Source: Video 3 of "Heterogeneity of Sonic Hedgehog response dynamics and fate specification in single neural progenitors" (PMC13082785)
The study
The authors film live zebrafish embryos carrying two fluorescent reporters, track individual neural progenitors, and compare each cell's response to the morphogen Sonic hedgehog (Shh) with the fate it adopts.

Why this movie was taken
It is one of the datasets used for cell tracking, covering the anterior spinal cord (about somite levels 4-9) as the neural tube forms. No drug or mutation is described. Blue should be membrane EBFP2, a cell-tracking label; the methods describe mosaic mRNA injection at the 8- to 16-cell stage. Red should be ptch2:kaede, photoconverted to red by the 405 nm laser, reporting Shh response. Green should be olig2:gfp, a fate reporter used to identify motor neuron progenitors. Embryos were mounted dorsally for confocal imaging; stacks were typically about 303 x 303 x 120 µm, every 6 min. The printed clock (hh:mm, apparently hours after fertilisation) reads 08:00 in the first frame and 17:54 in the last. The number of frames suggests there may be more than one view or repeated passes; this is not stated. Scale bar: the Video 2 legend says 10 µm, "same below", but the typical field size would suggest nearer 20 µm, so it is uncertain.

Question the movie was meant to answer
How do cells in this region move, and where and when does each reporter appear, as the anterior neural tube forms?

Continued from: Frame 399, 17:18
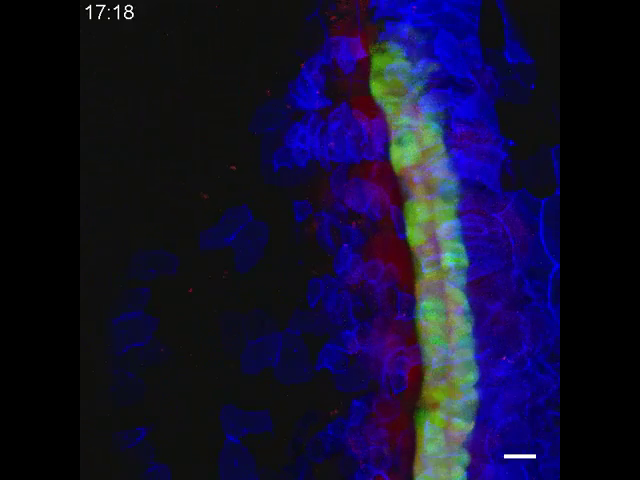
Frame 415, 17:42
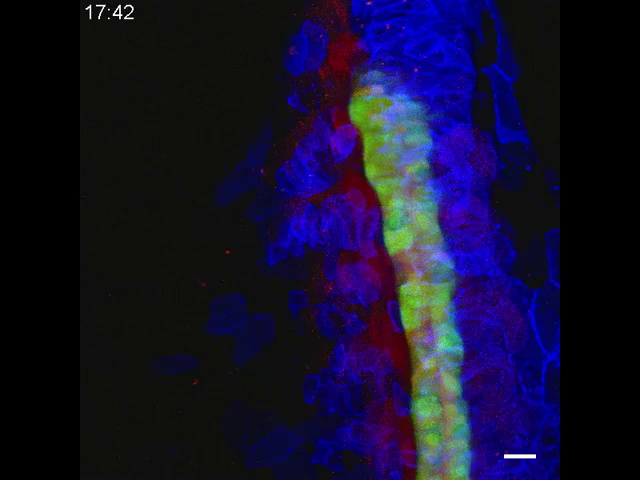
The neural column is keeping its form while more of its anterior end comes into view. The posterior shift is mostly embryo movement because lateral cells travel about as far. The column does not narrow consistently, and its roughly tenth greater spacing between midlevel and posterior olig2:gfp cells could be slight extension or tilt.

Anteriorly, olig2:gfp fills in on the denser flank: a bright cell stands out by 17:30, and by 17:42 transverse olig2:gfp-positive bars lie opposite the brighter half. New olig2 activation is possible, but rotation into view is likelier over minutes. EBFP2-rich, transversely elongated cells beyond the front are olig2:gfp-poor, suggesting an anterior limit to strong olig2 expression or more dorsal progenitors overlying it. The midline seam remains clear only posteriorly; no lumen is visible.

Beside the column, successive EBFP2 blocks now sit on either side of a ptch2:kaede-filled cleft. This segmentation strengthens the somite reading and favours adaxial mesoderm for much of the medial strip.

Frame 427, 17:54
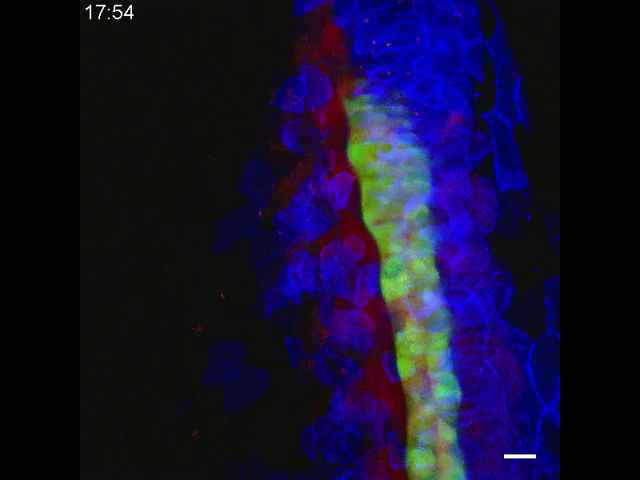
The neural column is holding its form while still more of its anterior end comes into view. Column, lateral blocks and surface epithelium all move posteriorly by almost the same amount, so this is mostly embryo movement, with no measurable narrowing or extension. The ptch2:kaede-filled cleft between EBFP2 blocks persists, in keeping with the somite reading.

Ahead of the bright anterior olig2:gfp cell, a fuller stack of thin transverse olig2:gfp bars is visible by 17:54. Rotation or depth probably exposes them, since GFP rarely builds up this fast. The anterior limit to strong olig2 expression I suggested at 17:42 now looks less likely than overlying olig2-poor cells.

On the denser flank, a compact oval EBFP2-rich cell appears within the domain between 17:48 and 17:54. It could be rounding for mitosis or coming up from another depth; no daughters are seen. The seam still shows no lumen. By the end, mediolateral intercalation has gathered bilateral olig2:gfp populations into one column, but the images alone cannot match each cell's Shh response history to its fate; that needs tracking.

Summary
Zebrafish neural progenitors respond to midline Shh while still moving. Patched inhibition is relieved, Gli targets such as ptch2 switch on, and intermediate response typically permits olig2, marking motor neuron progenitors. From 08:00 to about 10:00, epiboly and convergence brought scattered membrane-EBFP2 cells toward the midline without convincing reporter signal. By 09:30 a dim column of stacked, transversely elongated cells, probably axial mesoderm, lay between them; from about 10:00 midline tissue slid posteriorly past the sparser flank and lengthened. The first plausible olig2:gfp appeared around 10:00 and resolved into paired groups by 11:00. Diffuse ptch2:kaede became detectable between them and along one side from about 11:12.

From 12:00 to about 14:48, lateral cells outpaced medial ones, and EBFP2 cells stretched transversely and wedged into the domain. Mediolateral intercalation therefore probably drove its narrowing and lengthening. The olig2:gfp groups bridged the midline from about 12:12 and were nearly continuous by 13:18. They formed a narrow column by 16:00, roughly a third of their combined 11:36 width, though tilt and depth affect that estimate. A midline seam then sharpened, with no visible lumen. Late posterior shifts were mostly embryo movement.

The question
The movie answers this partly. Cell movement is the clearest part: flank cells move medially, midline tissue extends posteriorly (10:00-11:36), and the bilateral populations merge into one column (11:36, 13:18, 16:00), with intercalating cells most convincing at 13:18-14:18. Reporter location is also fairly clear: olig2:gfp fills the future column, while ptch2:kaede extends through midline cells and an olig2-poor lateral strip. Reporter timing is weaker. Green signal preceded diffuse ptch2:kaede. Unconverted Kaede is probably a minor part of it, because ptch2:kaede-rich tissue shows little green (posterior midline at 12:00, lateral strip at 16:00). But maturation, photoconversion and detection limits still prevent reading this as olig2 preceding Shh response, and in the posterior companion movie diffuse ptch2:kaede comes first, by 11:00, with olig2:gfp appearing inside it from about 11:42. Tilt and depth changes confound rates and late appearances (17:30-17:54). Individual response histories and fates require three-dimensional tracking.

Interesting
1. A ptch2:kaede-positive, olig2-poor strip borders the column sharply (13:18, 16:00) and joins a cleft between EBFP2 blocks by 17:42-17:54. It is probably Shh-responsive adaxial mesoderm beside the notochord and somites (fairly sure): a companion cross-section shows ptch2:kaede walls there, below the neural tissue. Some lateral progenitors may be included. Transverse reslices of this dataset, or staining for prdm1a and Sox2, would settle it.

2. Some ptch2:kaede-rich cells among olig2:gfp cells stay olig2-poor (13:18, an anterior bar at 16:00). They could be future floor plate or p3 cells, or late olig2 activators (low confidence). Tracking followed by foxa2 and nkx2.2 staining would test this.

3. One EBFP2 cell stretched nearly to the opposite flank's labelled cells as green came to fill most of it (13:18-14:00), and spanning bars later appeared as left-right pairs (from about 16:18). Cells might activate olig2 while intercalating, and later divide across the midline, as almost all neural plate cells seem to do in other work (PMC2791883). The stretching is clear; its own olig2 expression is plausible, while division is a guess. Nuclear and Pard3 labelling with single-cell tracking would test both.

